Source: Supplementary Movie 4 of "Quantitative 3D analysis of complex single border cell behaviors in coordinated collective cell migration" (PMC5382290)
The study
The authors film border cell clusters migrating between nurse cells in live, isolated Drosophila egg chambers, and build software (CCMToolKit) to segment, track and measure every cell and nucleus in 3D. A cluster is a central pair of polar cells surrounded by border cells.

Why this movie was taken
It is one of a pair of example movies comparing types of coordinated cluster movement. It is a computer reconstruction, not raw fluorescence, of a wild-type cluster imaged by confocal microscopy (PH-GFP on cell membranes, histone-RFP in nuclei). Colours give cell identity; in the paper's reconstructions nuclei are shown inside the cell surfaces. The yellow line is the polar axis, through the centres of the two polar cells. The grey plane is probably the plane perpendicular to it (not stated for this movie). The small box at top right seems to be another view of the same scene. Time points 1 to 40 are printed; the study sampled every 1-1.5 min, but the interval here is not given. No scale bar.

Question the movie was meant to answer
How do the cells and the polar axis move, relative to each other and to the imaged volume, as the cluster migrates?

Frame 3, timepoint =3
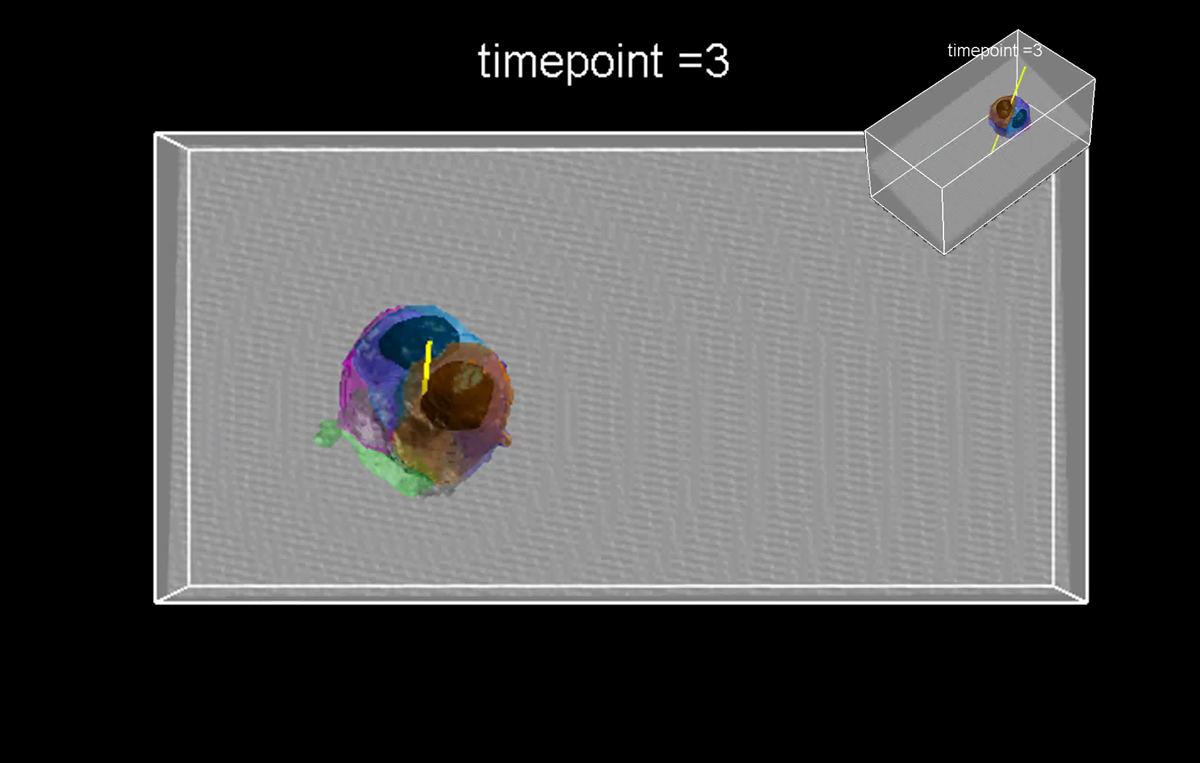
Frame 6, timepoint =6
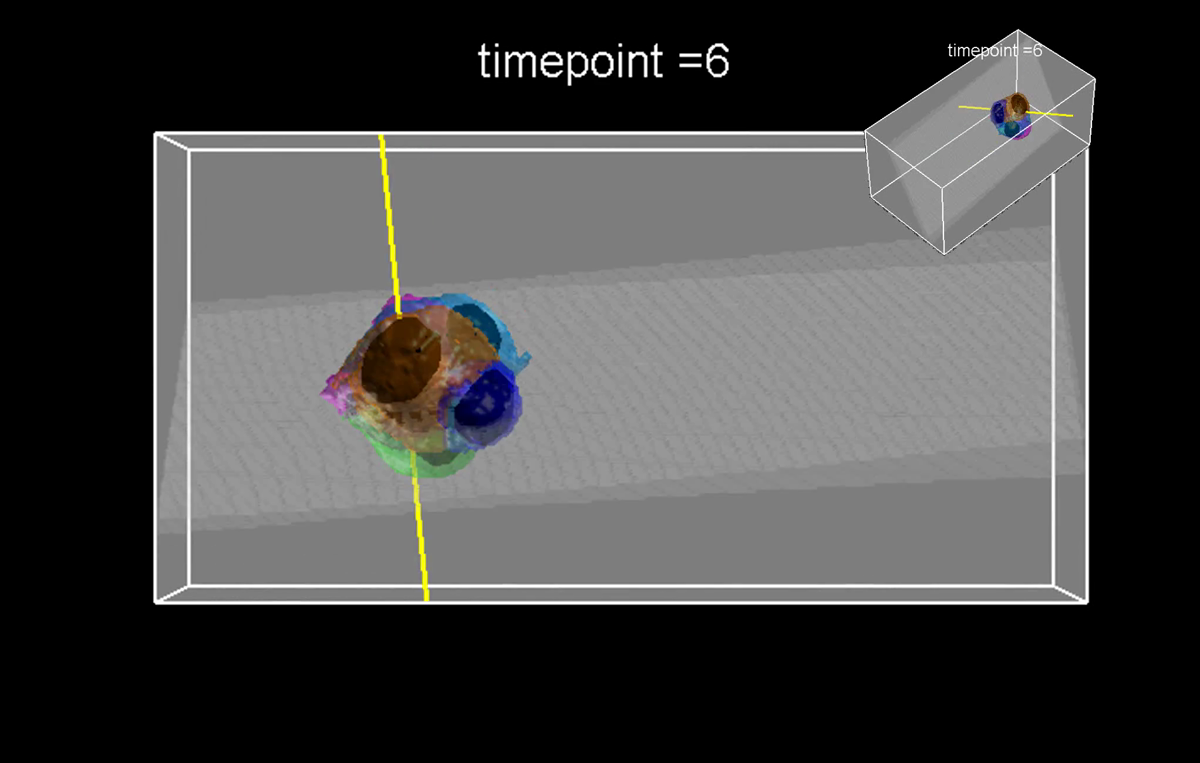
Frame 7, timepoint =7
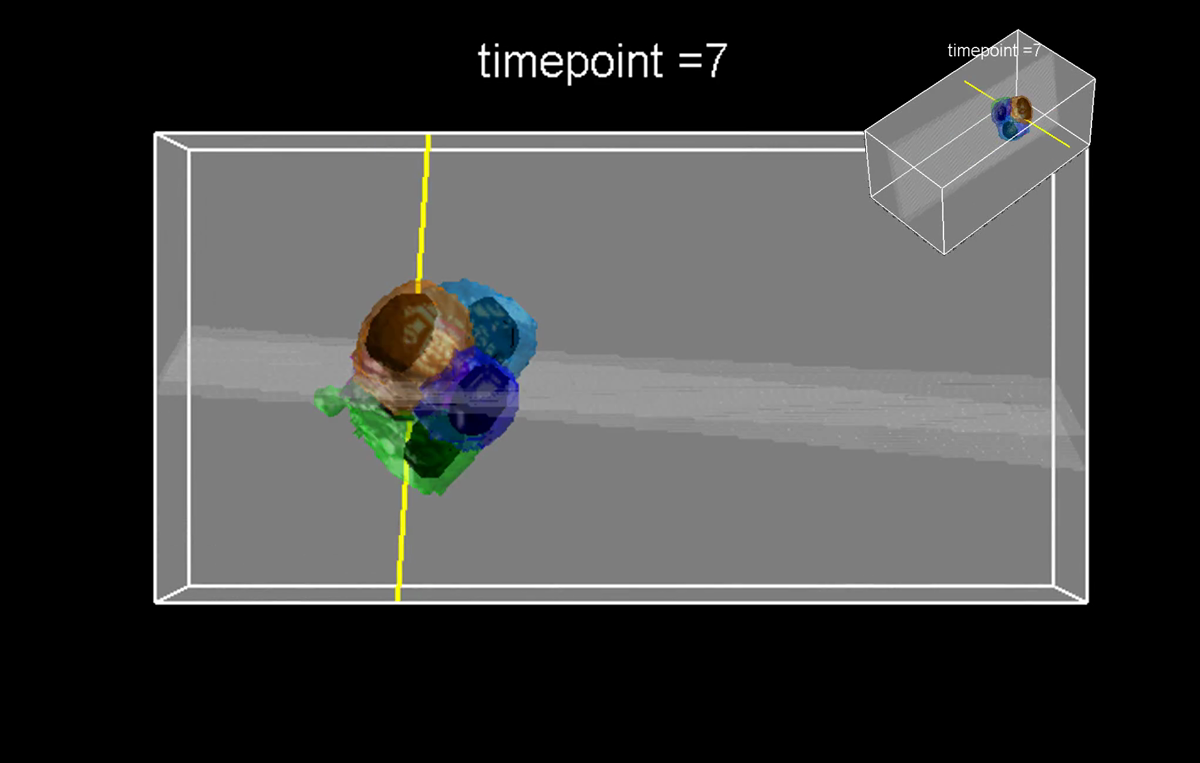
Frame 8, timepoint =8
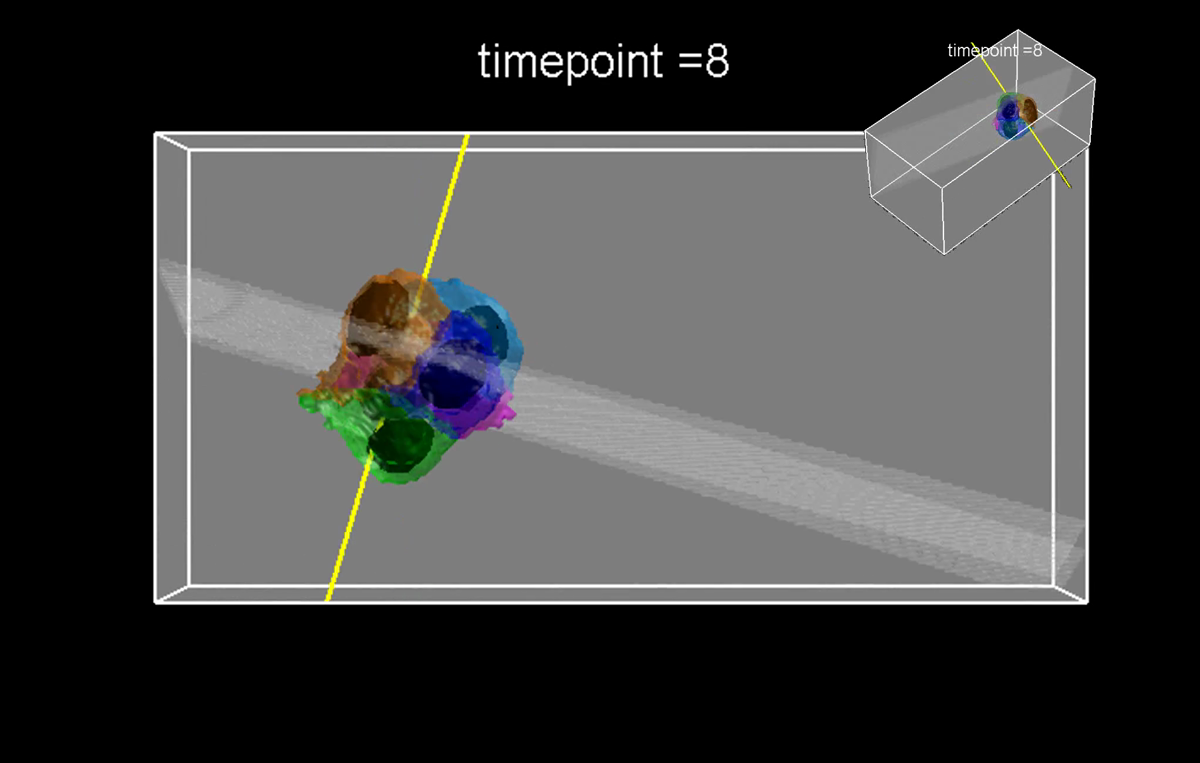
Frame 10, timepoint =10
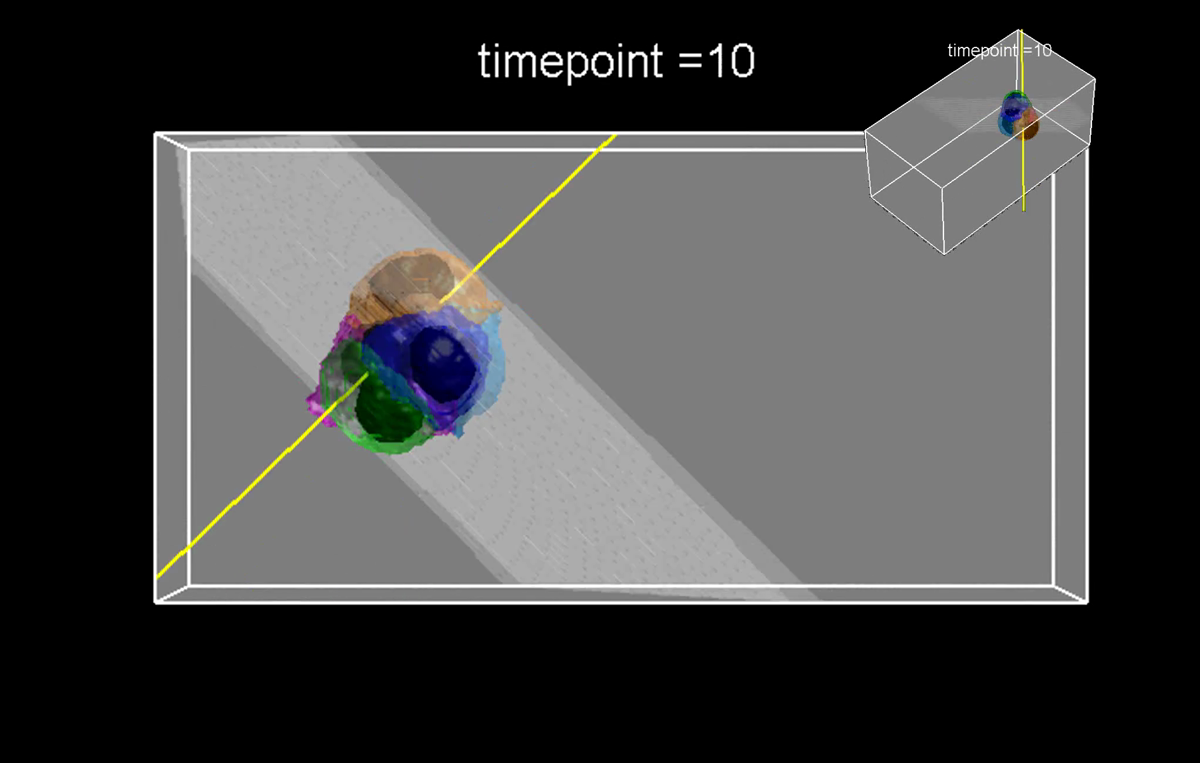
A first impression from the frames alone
One rear site is held in turn by different border cells, and travel begins about when it is left. From frames 2 to 15 a knob, tail or wedge recurs at nearly the same place in the imaged volume while the jacket rolls past it. The owner changes: the lowest cell at 2-4 and 7-9, other cells around 5-6, then the rear cell from 10 onward. A protrusion that belonged to one cell should be carried round by the roll, so a fixed place with changing owners suggests an external anchor passed from cell to cell. This could be a nurse-cell junction or the site of detachment from the epithelium. The rear margin stays put until about 14-15 and has clearly moved off by 18, when travel first becomes clear. The notes treated the early knobs and the later wedge as separate episodes. A strip of non-cluster membrane given to different cells by segmentation would look the same.

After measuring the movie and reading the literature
Rear knob changes colour, but isn't an anchor
In one rolling cell cluster a small rear knob seems to pass from cell to cell, but it is no more fixed in the tissue volume than in the cluster, and its quick colour flips are more likely software relabelling than cells handing over a grip, though the raw images needed to prove this are not available.

The deciding tests cannot be run here: raw membrane fluorescence, nurse-cell landmarks and the knob's depth are all missing. What follows concerns one cluster.

The cluster rolls almost on the spot before it travels. The first reader saw a rear knob that stays put while different cells own it, and proposed an external anchor whose release starts migration.

The knob is there in 11 of 11 frames from 2 to 12, in varying form, and on the uncoloured surface of the same cluster in Movie 12. Its colour changes in 4 of 10 steps: green at 2-4, bluish at 5, magenta at 6, green at 7-9 with orange at 8, magenta at 10-12. At 13-15 only a rounded rear edge remains.

The place is not clearly fixed. The knob moves about 5 um in a cluster about 20 um across, and its scatter is no smaller in the imaged volume than relative to the cluster's own centre (SDs by hand; the vertical difference is slight). A cluster that hardly moves has a rear edge that hardly moves, with no anchor needed.

I read the quick flips at 5-6 as relabelling, at about 60%. The software makes one constant-volume mask, then divides it by watershed from the nuclei on a weak membrane signal, and the authors warn of remaining errors. A knob of similar outline going green, blue, magenta, green in 2-minute steps fits that. Several results count against it: the knob jumps when ownership changes at 4-5 and 9-10, the green nucleus follows it at 7-9 but not at 4-5, manual checks of 10 cells agreed well with the software, and the rear label in Movie 3 never flips in 39 steps. Separate ordinary projections by neighbouring cells remain a serious rival, about 28%. Neither needs an anchor.

The timing claim adds little, because rear departure is nearly the definition of travel. In this single event the front extends first, 505 to 570 px over 11-15, while the rear advances only from 16. That is consistent with the paper's link between external protrusions and running, but does not show cause. In Movie 3 one cell stays rearmost in 40 of 40 frames while the rear edge advances almost 300 px.

The paper includes the knob, without comment, in Fig. 6c. Figures 2 and 4 were not opened. Five abstract searches found no such relay, which is weak evidence of absence. I put the anchor relay at about 6%.

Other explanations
1. Ordinary, separate projections made by different cells near the rear, no anchor. For: position jumps at owner changes; green knob and nucleus move the same way at 7-9; magenta knob persists at 10-12. Against: a similar outline with a different colour at 4, 5, 7 and return to the first owner within about 6 min. About 28%.
2. External anchor handed between cells. For: the rear edge stays within 28 px in x at 1-15; egg chamber drift was corrected. Against: a nearly stationary cluster has a nearly stationary rear edge anyway; scatter is no smaller in the volume frame; no discrete knob at 13-15. About 6%.
3. Non-cluster membrane absorbed by the mask. For: would explain flipping owners. Against: PH-GFP is driven by slbo/upd-Gal4 and nurse membrane is in another channel. About 4%.
4. Release of a rear hold triggers travel (a timing claim, separate from 1-3). Rear departure and travel are nearly the same measurement. Front extension starts at 12-13, before the rear moves at 16: 1 of 1 event, correlation only. A magenta rear tail is present at 23-25 while mean x goes 486 to 510, and in Movie 3 a dark-blue cell is rearmost in 40 of 40 frames while the rear edge goes 358 to 653 px.
Caveat: if the roll axis passed near the rear, a cell's knob would stay put with no anchor. My axis estimates were too noisy to decide.

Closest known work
PMC5382290 (source, opened; nearest): same cluster; rotation with internal extensions, cells changing front/rear place by rotation or neighbour exchange, external protrusions associated with running. Left over here: only an unannotated rear knob with changing colour, in one cluster.
PMC9519887 (opened at selected passages): delamination timed when trailing cells leave the follicular layer. Same: a trailing attachment ends. Differs: no fixed site passed between rolling cells.
PMC6718686 (Misshapen; abstract opening only, not opened): leader protrusions coordinated with rear contractility. Differs: no rear site held in turn.
PMC8129793 (USP22/nonstop; abstract opening only, not opened): cluster tumbling on loss of polarised protrusions. Differs: no anchor.

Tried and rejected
A first silhouette measure failed at frame 6 and was replaced; frame 7 is still poor in checks because the grey plane or the printed arrow cuts the mask. Knob depth from the inset failed, although the inset was calibrated to 1.6 px in u. Rotation axes from nuclei and the polar line were noisy and not used. Green nucleus positions catch part of the nucleus at 4-6 and include cytoplasm at 8 and from 10. Movie 7 shows no surfaces. The first time-step search in Movie 12 found none and was redone.

